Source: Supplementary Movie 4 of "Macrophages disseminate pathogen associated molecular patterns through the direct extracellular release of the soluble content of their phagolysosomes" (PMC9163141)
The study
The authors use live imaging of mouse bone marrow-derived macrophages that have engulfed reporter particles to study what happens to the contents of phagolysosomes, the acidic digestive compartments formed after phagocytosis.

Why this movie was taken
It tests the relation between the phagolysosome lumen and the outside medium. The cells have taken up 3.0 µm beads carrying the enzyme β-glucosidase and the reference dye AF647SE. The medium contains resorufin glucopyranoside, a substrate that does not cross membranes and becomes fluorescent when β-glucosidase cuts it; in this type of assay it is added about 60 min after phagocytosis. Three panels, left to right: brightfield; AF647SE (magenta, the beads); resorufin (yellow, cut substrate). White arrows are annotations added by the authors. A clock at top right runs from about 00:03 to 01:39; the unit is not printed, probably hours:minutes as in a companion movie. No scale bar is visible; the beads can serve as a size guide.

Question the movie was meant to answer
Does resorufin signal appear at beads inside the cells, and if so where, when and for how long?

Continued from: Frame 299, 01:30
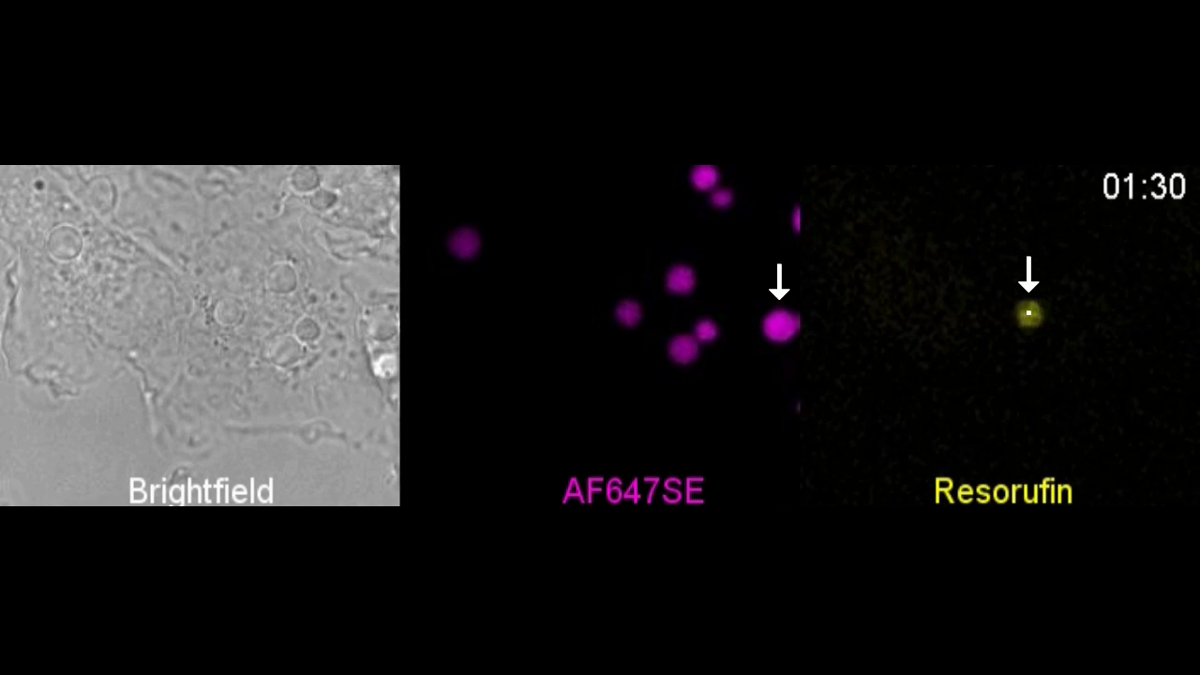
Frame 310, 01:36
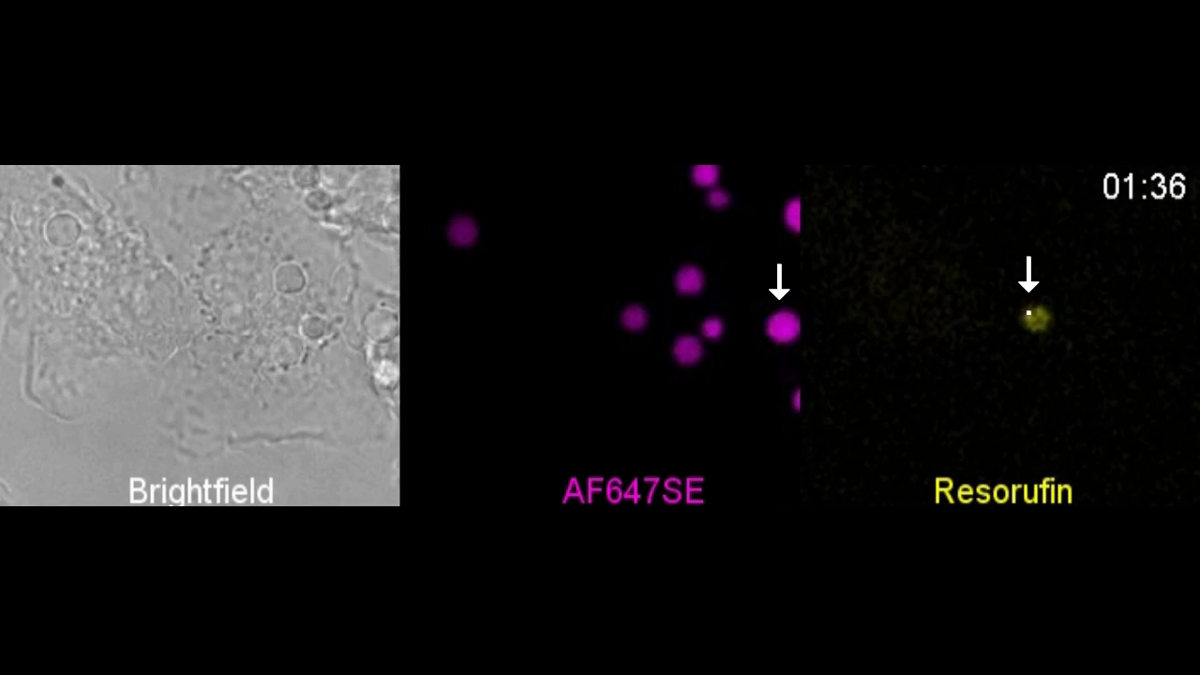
The phagolysosome around the pair's upper bead keeps its cut substrate through 01:33 and 01:36, slightly brightest at 01:33 and otherwise near its starting level. This second pulse therefore spans at least three time points, against two for the first, so how long the signal lasts varies even within one compartment. The lumen may have reclosed around its product, or continued entry and cleavage may be offsetting loss. Resorufin followed the bead as it shifted about a third of a diameter toward the cell's lower margin, then as far sideways toward its neighbours, so the product stays with the compartment without visible spread into the cytoplasm.

The lower bead barely moved and the small bead drew about a sixth of a diameter away from it, yet both remain dark. Extra beads at the right edge came into view and partly withdrew, also without resorufin.

The left macrophage drew its outer margin into an angular fold, while the central cell kept a thin strand beyond its compact, vesicle-rich cytoplasm. Probably actomyosin contraction continues, with no visible loss of product.

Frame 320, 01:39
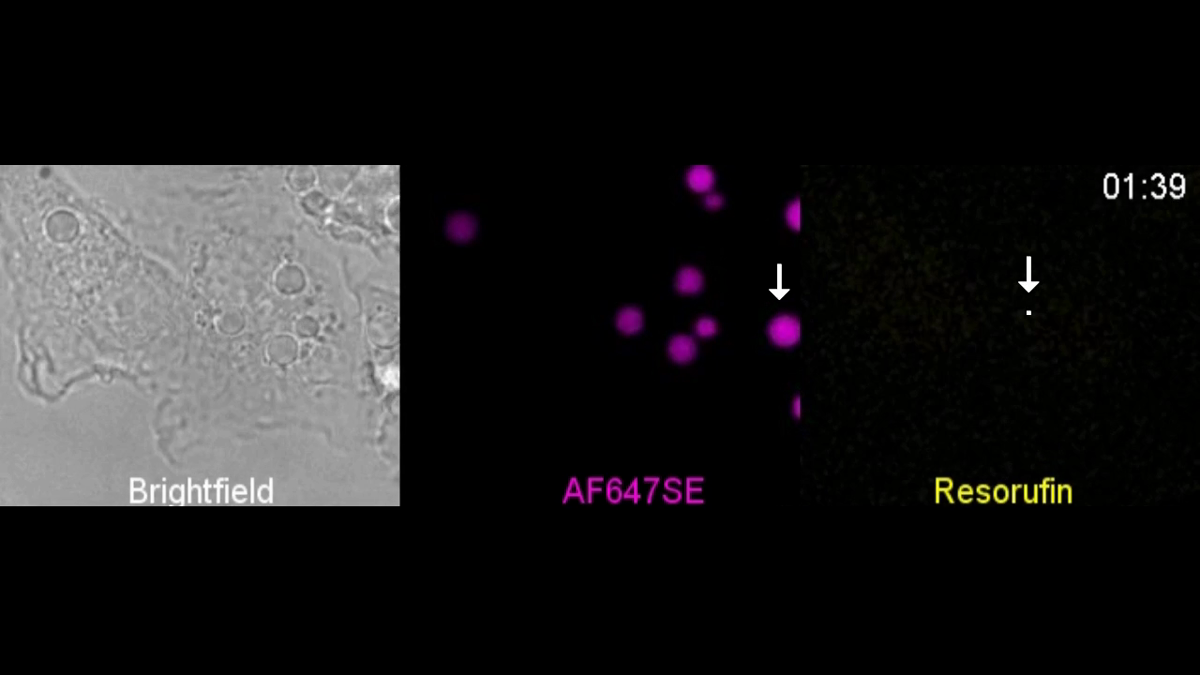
The phagolysosome around the pair's upper bead loses its cut product a second time. Its resorufin, sustained through 01:36, falls by 01:39 to a few per cent of that level, a trace barely above the surrounding cytoplasm, while AF647SE remains clear on the bead, which moved only about a fifth of a diameter toward the left cell. Neither bead loss nor defocus explains this. If the clock is hours:minutes, the second pulse lasted about 6 to 12 minutes and the first 3 to 9.

Loss within one step fits a fresh opening that flushes product out, but re-acidification, or substrate supply ending as product escapes through the membrane, could look similar. The diffuse signal in the central cell's granular cytoplasm is at its highest of the movie in this last time point. That would fit some product leaking into the cell, but it is weak, seen once, and the left cell has brightened gradually without any pulse. Two complete pulses support intermittent access confined to one compartment; no other bead gained resorufin.

Both macrophages re-spread: the left cell formed a scalloped, ruffle-edged lamella, and the central cell's strand gave way to a broad lamella. Since the first pulse survived re-spreading at 01:15, this does not by itself end the signal.

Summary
Macrophages hold engulfed beads in phagolysosomes, whose membrane should keep substrate in the medium away from bead-bound β-glucosidase. From 00:03 to 01:09 no bead showed clear resorufin. Meanwhile both main macrophages repeatedly withdrew and re-spread their ruffled margins, probably by actomyosin contraction and actin-driven protrusion. Beads in the central cell moved individually and often reversed, as microtubule transport or cytoplasmic flow could produce.

At 01:12 one compartment, around the upper bead of the central pair, gained strong bead-sized resorufin. It brightened by about a fifth at 01:15, lost the signal by 01:18 and stayed dark through 01:27. A second pulse appeared at 01:30, persisted through 01:36 and fell to a trace at 01:39. AF647SE remained on the bead, and product moved with it without a visible halo. Active enzyme therefore met substrate inside one compartment. Intermittent opening to the medium, followed by closure and later loss of product, is the most economical reading, but no opening was seen directly.

Alongside the pulses, a weak diffuse resorufin-channel signal rose steadily over the left macrophage, roughly fourfold above the cell-free background, and the cell-free background rose too. Fixed autofluorescence would not do this. Slow cleavage elsewhere, with uptake of product or substrate, is a likely source.

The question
Yes: resorufin appeared at one bead within the central macrophage, in two pulses. It was clearly present at 01:12–01:15 and 01:30–01:36, dark at 01:18–01:27, and at most a trace at 01:09 and 01:39. If the clock is hours:minutes, as in the companion movies, the pulses lasted about 3–9 and 6–12 minutes. All beads carry a constant, bead-shaped signal of about 2% of the pulse, probably bleed-through or bead autofluorescence, so "dark" means no rise above that.

The movie answers where and when clearly, but the mechanism only partly. Vesicular delivery of substrate or luminal pH changes remain possible, and brightfield cannot prove complete enclosure. Darkness does not prove closure, since a wide-open compartment could lose product too fast to detect. One responding bead gives no reliable frequency.

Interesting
First, both pulses arose in the same compartment while neighbours stayed dark. Some phagolysosomes may be predisposed to exchange, perhaps by membrane composition or proximity to the plasma membrane, or other beads may have lost enzyme. In the study's Beclin 1 movie, with α-amylase beads and a different resorufin substrate, one to four resorufin-positive spots appear at most time points in the control panel and none reach the same threshold in the Beclin 1-deficient panel. Such pulses are therefore not peculiar to one bead and may need autophagy machinery. Tracking many beads, then permeabilising the cells to check remaining enzyme activity, would show why neighbours differ.

Second, each pulse lasted several minutes, then vanished within one step. Reopening could flush product out, but resorufin is membrane-permeant (PMC9032648), and luminal pH can recover fast: in the companion S. aureus movie a neutralised compartment re-acidifies within one time step. My confidence in flushing is moderate. The weak rise in diffuse signal in the central cell at 01:39 leaves leakage into the cell open. Faster imaging with a pH reporter and an impermeant luminal dye, plus TIRF for openings near the coverslip, would test it.

Third, contraction, re-spreading and bead movement recurred for over an hour without a pulse, so none alone suffices for access; I am fairly confident. They might still contribute: contraction and a widening pair gap accompanied the first onset, and the gap had widened again just before the second. Correlating onsets with edge motion across many cells, with acute actin, myosin or microtubule inhibition, would test this.

